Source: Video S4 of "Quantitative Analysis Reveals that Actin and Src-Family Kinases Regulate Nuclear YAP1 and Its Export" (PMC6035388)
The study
The authors use photobleaching and mathematical modelling to measure how the transcriptional regulator YAP1 moves and binds in mouse mammary fibroblasts, either normal (NF1) or carcinoma-associated (CAF1).

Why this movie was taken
It is nuclear FRAP (fluorescence recovery after photobleaching) of cells stably expressing mutant YAP1 fused to the yellow fluorescent protein EYFP; brightness reports the fusion protein. Top row: 5SA, five serines mutated to block 14-3-3 binding. Bottom row: S94A, mutated to block binding to TEAD transcription factors. Left two columns NF1, right two CAF1; each cell is shown in greyscale and beside it in false colour (apparently blue low, red high; no key given). The circle appears to mark the bleached region. The paper says nucleoli were avoided when placing regions. Three frames precede a 2.9 s bleach at maximum laser power, then images every 60 ms; the printed clock runs from 0 to 17.79 s. Scale bar 4 µm.

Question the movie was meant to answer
After bleaching a spot in the nucleus, does fluorescence return there, how quickly, and does this differ between the mutants and cell types?

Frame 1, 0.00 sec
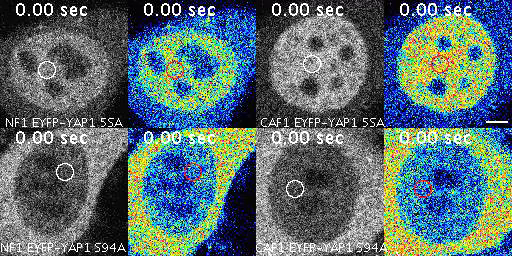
YAP1 carries growth and mechanical signals to the genome by shuttling between cytoplasm and nucleus. From other work, LATS kinases phosphorylate it, 14-3-3 proteins then bind and favour its cytoplasmic retention, and unphosphorylated YAP1 partners with TEAD factors on chromatin to drive transcription. Each mutant removes one of these interactions, and the cells show the expected consequences before bleaching. The 5SA protein, freed from 14-3-3, is concentrated in the nucleus of both fibroblasts, with a stronger contrast to cytoplasm in this CAF1 cell than in this NF1 cell. The S94A protein, unable to dock on TEAD, is more abundant in the cytoplasm than in the nucleus, probably because it lacks a nuclear anchor and remains open to export. These are steady-state balances, so they do not reveal how fast molecules move.

Within the nuclei, the fusion protein fills the nucleoplasm but is depleted from rounded patches, most clearly in the 5SA cells, which are presumably nucleoli. The marked regions lie in nucleoplasm and are as bright as their surroundings, so the pools are still intact. Bleaching will permanently darken the EYFP there; any return of signal must come from unbleached molecules moving in, slowed if binding to TEAD or chromatin holds YAP1 in place.

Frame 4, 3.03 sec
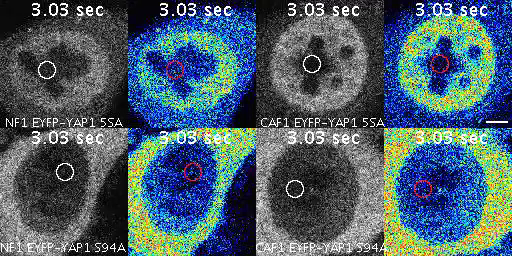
During the 2.9 s bleach, YAP1 molecules kept moving through the illuminated spot, so each nucleus now shows a different balance between destruction and mixing. All four nuclei lost a similar share of their protein, about 30-35%, but spread it differently. The 5SA protein is left with a deep local deficit: the circle holds only about 4% of its starting signal in the CAF1 cell and 23% in the NF1 cell, while the farthest nucleoplasm keeps over 90%. The CAF1 hole runs into the neighbouring nucleoli. Both deficits reach micrometres beyond the circle. Stray laser light must widen them, because immobile histone H2B in the study's control movie also gains a halo, but some 5SA probably exchanged during the pulse too.

The S94A protein has a shallower, broader deficit, still centred on the circle: about 40% of the starting signal remains there, rising smoothly to about 85% at the far side of the nucleus. This suggests it mixed faster during the pulse, as expected if losing TEAD binding frees it from chromatin, although its low starting signal makes the gradient hard to see by eye. The surrounding cytoplasm keeps roughly nine-tenths of its signal, so exchange across the nuclear envelope is evidently slower than mixing within the nucleus.

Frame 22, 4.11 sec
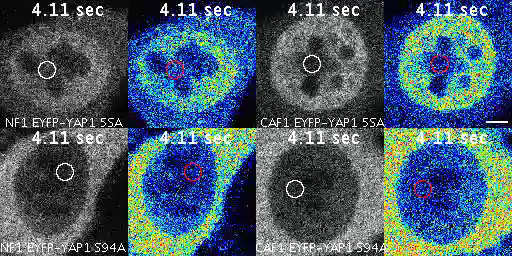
Both YAP1 mutants are refilling their bleached spots, which shows that much of each protein is mobile rather than locked onto chromatin. The 5SA protein started from the deeper hole: about a second after the bleach, the CAF1 circle has climbed from under a tenth to about a quarter of the level expected if the nucleus were fully mixed, and the NF1 circle from a third to just over half. Nucleoplasm far from the spot loses signal meanwhile, as expected if it supplies the centre. The CAF1 nucleoli begin to stand out again from the refilling nucleoplasm between them.

The S94A circles rise as well, from about 60% to 75-80% of the mixed level, as the broad gradient across each nucleus flattens. The dim patches in the CAF1 S94A nucleus were there before bleaching and are probably nucleoli. Free EGFP bleached the same way in the study's control movie was even near the spot in the first image, so both mutants move more slowly than an inert protein. Size alone could contribute, but 5SA lags further behind than S94A, which fits repeated, short-lived binding with TEAD a likely partner. Crowding by the adjacent nucleoli may also slow 5SA. S94A nuclei remain dimmer than cytoplasm, with no visible import.

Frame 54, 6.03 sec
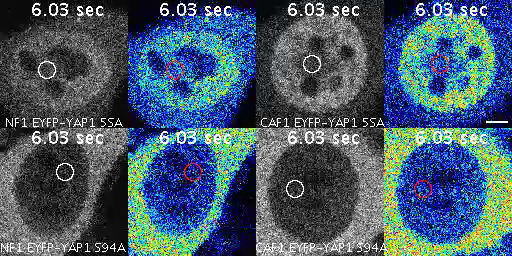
The 5SA protein keeps flowing into its bleached spot, but more gradually, as expected once the concentration difference driving net diffusion shrinks. Three seconds after bleaching, the NF1 circle has reached about 70% of the level of a fully mixed nucleus, and its nucleoli are better separated by refilled nucleoplasm. The CAF1 circle, which began deeper, has reached only about half, so much of its deficit remains. In both nuclei the far nucleoplasm has fallen as the centre gained. The binding that slows 5SA is therefore probably brief, with molecules repeatedly released and replaced; in human epithelial nuclei, most tracked YAP binding events last about 0.5-1 s (PMC12293108). I see no reliable difference in rate between these two cells.

The S94A protein has nearly finished: its circles reach about 90% of the mixed level in both cells, and only a faint gradient across the nucleus remains. Its nuclei still gain no visible signal from the brighter cytoplasm. TEAD loss may explain the faster mixing, since S94A in HeLa nuclei is almost entirely mobile (PMC12293108), but here S94A also retains its 14-3-3 sites, so this comparison alone cannot isolate TEAD.

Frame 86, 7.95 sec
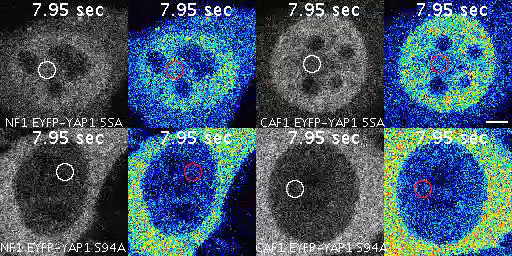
The 5SA protein is still moving from the outer nucleoplasm towards the bleached spot, but slowly. In the CAF1 nucleus, the region between the nucleoli has brightened relative to the outer nucleoplasm, and the peripheral rim stands out less than it did two seconds ago, so the outer pool is supplying the centre, as expected when a closed compartment redistributes a fixed stock. The circle has still reached only about 57% of the mixed level, so a real central shortfall remains. In the NF1 nucleus, the circle has risen to about 80%, while nucleoplasm beyond the large nucleolus, opposite the spot, remains brighter. The nucleoli remain dark in both cells, so they continue to exclude most 5SA rather than representing unrecovered bleaching.

A longer-bound 5SA fraction could account for this slow phase, but long-range diffusion around nucleoli would look similar.

The S94A circles edge up to just over 90% of the mixed level, close to even. Nuclear and cytoplasmic S94A are both fading, probably from imaging, and their ratio hardly moves, so nuclear import and export have not visibly restored the nuclear pool about five seconds after bleaching.

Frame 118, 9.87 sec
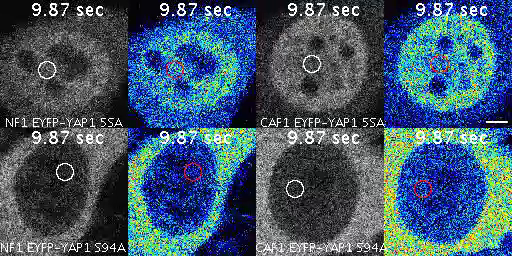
The two mutants now differ in how close they are to balance. The 5SA protein is still redistributing: the NF1 circle has reached nearly 90% of the mixed level, but the CAF1 circle only a little over 60%, visibly short of the outer nucleoplasm although net inflow has slowed. In the NF1 nucleus, nucleoplasm beyond the large nucleolus is still the brighter side. Before the bleach that side was no brighter than the spot, and its excess has shrunk steadily since, so it is a lingering bleach gradient, with the nucleolus probably lengthening the diffusion path.

The steady inflow into the CAF1 spot shows that most 5SA is not locked in place, but a remaining shortfall cannot yet separate a longer-bound fraction from slow long-range mixing. A final level below the starting one would not by itself indicate immobile protein, because the bleach destroyed part of a limited nuclear stock.

The S94A circles now match the average of their nuclei, so mixing at the spot is essentially complete about seven seconds after the bleach. No brightening spreads inward from the nuclear envelope, so import remains too slow, or too closely balanced by export, to register here.

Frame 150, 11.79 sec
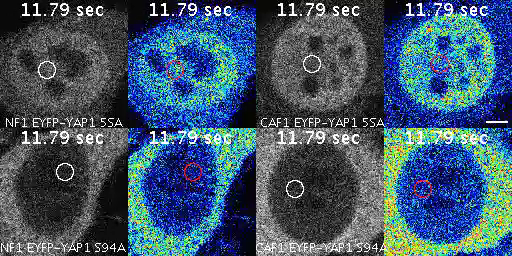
The 5SA protein continues a slow net redistribution that is hard to see between successive images. The CAF1 circle has gained a few percent over these two seconds, to nearly 70% of the mixed level, and still sits below the outer nucleoplasm. In the NF1 nucleus, the circle is at about 90%, and the excess beyond the large nucleolus is smaller than two seconds ago. A difference in thickness would stay fixed, so this shrinkage supports a fading bleach gradient across the nucleus. The nucleoli still exclude 5SA nearly nine seconds after bleaching.

S94A shows no further spot recovery: its circles match the nuclear average, and the nuclei stay dimmer than cytoplasm without gaining signal from it. Mixing within the nucleus is therefore still clearly faster than any net refilling across the envelope, but an unchanging nuclear-to-cytoplasmic ratio cannot separate slow transport from import balanced by export.

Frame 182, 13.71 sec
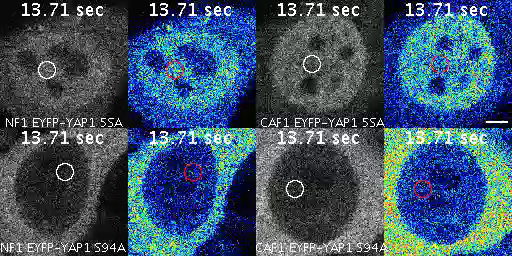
The 5SA protein is close to even in the NF1 nucleus but not yet in the CAF1 nucleus. About eleven seconds after the bleach, the NF1 circle reaches the nuclear average, and the brighter nucleoplasm beyond the large nucleolus stands out much less, as a fading gradient should. The CAF1 circle stands at about three-quarters of the mixed level and is still creeping up against the overall dimming from imaging. Its hole began deeper and lies in a corridor between nucleoli, so slow long-range supply could explain the lag without any difference in binding between the cell types. The nucleoli stay dark.

S94A remains even at both circles, and the dim patches beside the CAF1 circle persist, as expected for nucleoli. With cytoplasmic S94A still abundant just outside the envelope, the lack of nuclear gain shows that net import is small on this timescale. A plateau alone cannot reveal binding lifetimes; the early recovery carries most of that information.

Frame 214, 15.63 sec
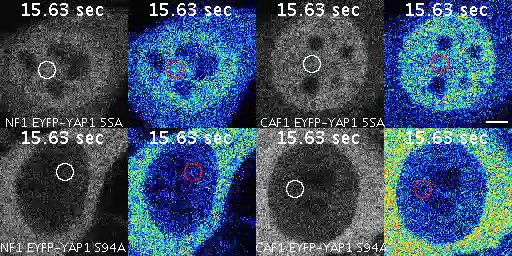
The 5SA protein in the NF1 nucleus and S94A in both nuclei show little net movement twelve to thirteen seconds after the bleach, while 5SA in the CAF1 nucleus is still slowly evening out. The NF1 circle fluctuates around the nuclear average, and nucleoplasm beyond the large nucleolus is now only about 6% above it, so little of the bleach gradient is left. The CAF1 circle is near 80% of the mixed level, still a visible shortfall against the outer nucleoplasm, and its gain over two seconds emerges only when many images are averaged.

The S94A circles still match nearby nucleoplasm, and the CAF1 dim patches keep their places beside the circle, as fixed bodies such as nucleoli would. Cytoplasmic S94A still produces no visible nuclear gain. The slower finish of 5SA in CAF1 than in NF1 comes from one cell of each, with a deeper starting hole in the CAF1 cell, so it cannot establish a difference between cell types.

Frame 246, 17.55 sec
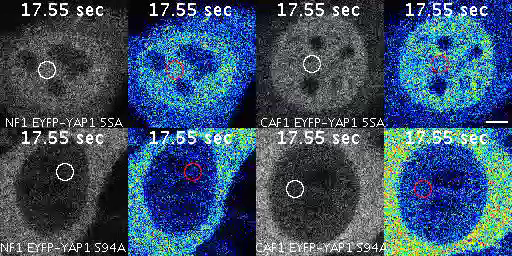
Three of the four nuclei end the recording near balance about 14.5 seconds after the bleach; the CAF1 5SA nucleus does not quite. There the circle has reached about 80% of the level of a fully mixed nucleus, with the nucleoplasm around it also slightly low and the far side slightly high, so a shallow gradient survives. In the NF1 nucleus, 5SA is level at the circle and the asymmetry beyond the large nucleolus has nearly gone. S94A shows no spot deficit and no gain spreading in from its brighter cytoplasm.

Taken together, the 5SA holes filled with a half-time of about 3 s in both cells, and S94A's shallower deficits with about 1.5-2 s, which fits 5SA being delayed by brief binding, probably to TEAD on chromatin. S94A had already mixed substantially during the bleach, so its visible recovery is only the last part of the process. The remaining CAF1 shortfall could be a longer-bound 5SA fraction or slow diffusion around nucleoli. For both mutants, the contrast between nucleus and cytoplasm persists, so net exchange across the envelope is small on this timescale. Any difference between NF1 and CAF1 would need measured curves from many cells.

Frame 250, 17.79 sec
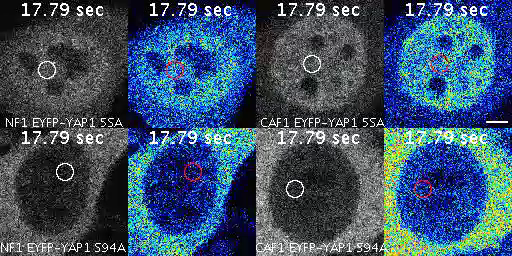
Neither YAP1 mutant redistributes visibly in this last quarter second; any change is no larger than flicker. The NF1 5SA protein is level with comparable nucleoplasm at its circle, while the CAF1 circle closes still somewhat below the outer nucleoplasm. 5SA stays depleted from the nucleoli, and S94A stays dimmer in the nucleus than in the cytoplasm, with no deficit at its circles.

Such steadiness does not mean the molecules are still: those inside the spot are presumably still being exchanged, but where bleached and unbleached copies are well mixed, that traffic no longer shows. TEAD as the brake on 5SA remains an inference, because the two mutants also differ in 14-3-3 binding. It is supported by other work in which S94A was far more mobile than normal YAP and extra TEAD1 slowed YAP down (PMC12293108). A mutant carrying both changes, bleached in the same way, would test whether losing TEAD binding alone speeds 5SA up.

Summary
YAP1 moves between cytoplasm and nucleus, and binding partners set where it accumulates and how freely it travels. At 0.00 s, the 5SA protein, unable to bind 14-3-3, was concentrated in both nuclei. The S94A protein, unable to bind TEAD, was more abundant in the cytoplasm. At 3.03 s, just after the bleach, every nucleus had lost about 30-35% of its protein. 5SA kept a deep local deficit (about 4% of the starting signal left at the CAF1 circle, 23% at the NF1 circle), while S94A had a shallower gradient across the nucleus, with about 40% left at the circle. Both then refilled from the outer nucleoplasm. S94A reached about 90% of the fully mixed level by 6.03 s and was even at the circle by 9.87 s. 5SA at the NF1 circle reached about 70% at 6.03 s and was even by about 13.7 s; the CAF1 circle was at about half at 6.03 s and still near 80% at the end. The brighter side of the NF1 5SA nucleus was a bleach gradient that faded. S94A's nuclear pool gained nothing visible from the cytoplasm by 17.79 s. Overall dimming, strongest in the NF1 S94A cell, probably reflects bleaching by imaging.

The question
Fluorescence returns to the spot for both mutants, so most of each protein is mobile. In these four cells, the spot recovered relative to its nucleus with half-times of roughly 3.0 s (NF1) and 3.4 s (CAF1) for 5SA, and 1.8 s (NF1) and 1.4 s (CAF1) for S94A. These times include mixing across the whole nucleus and are not binding rates. S94A also had the shallower deficit at the end of the bleach, another sign of faster mixing. The mutants therefore differ, consistent with TEAD binding slowing 5SA, and other work finds S94A far more mobile than normal YAP (PMC12293108); but here the mutants also differ in 14-3-3 binding. I see no reliable NF1-CAF1 difference in rate. The CAF1 5SA spot ended less completely refilled, but it began deeper and lay between nucleoli, and one cell per condition leaves that comparison open.

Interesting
1. Nuclear S94A stays depleted beside a brighter cytoplasm through 17.79 s. I am confident that net refilling is small on this timescale. It is not an absence of transport: in the study's companion movie, continual bleaching inside the nucleus drains the target cells' cytoplasmic S94A to about half over five minutes, while neighbouring cells lose much less. Repeating such experiments with and without the export inhibitor leptomycin B would separate import from export.

2. YAP1 is depleted from rounded bodies, presumably nucleoli, before and after bleaching, and in both mutants, so neither TEAD nor 14-3-3 binding is needed for it. Free EGFP in the study's control movie is also depleted from similar bodies, though less strongly, so general exclusion by dense nucleolar material probably contributes, with the larger size of the YAP1 fusion or a lack of binding sites adding to it. I am confident of the depletion but not its cause. A nucleolar marker and inert proteins of matched size would help.

3. 5SA is more strongly nuclear in the CAF1 cell than in the NF1 cell at 0.00 s (nucleoplasm about 4 times cytoplasm, against about 2.6). Carcinoma-associated fibroblasts might import or retain YAP1 differently even without 14-3-3 binding. My confidence is low, since expression or cell shape could explain it. Nuclear-to-cytoplasmic ratios in many cells matched for expression, then import and export measurements, would test it.

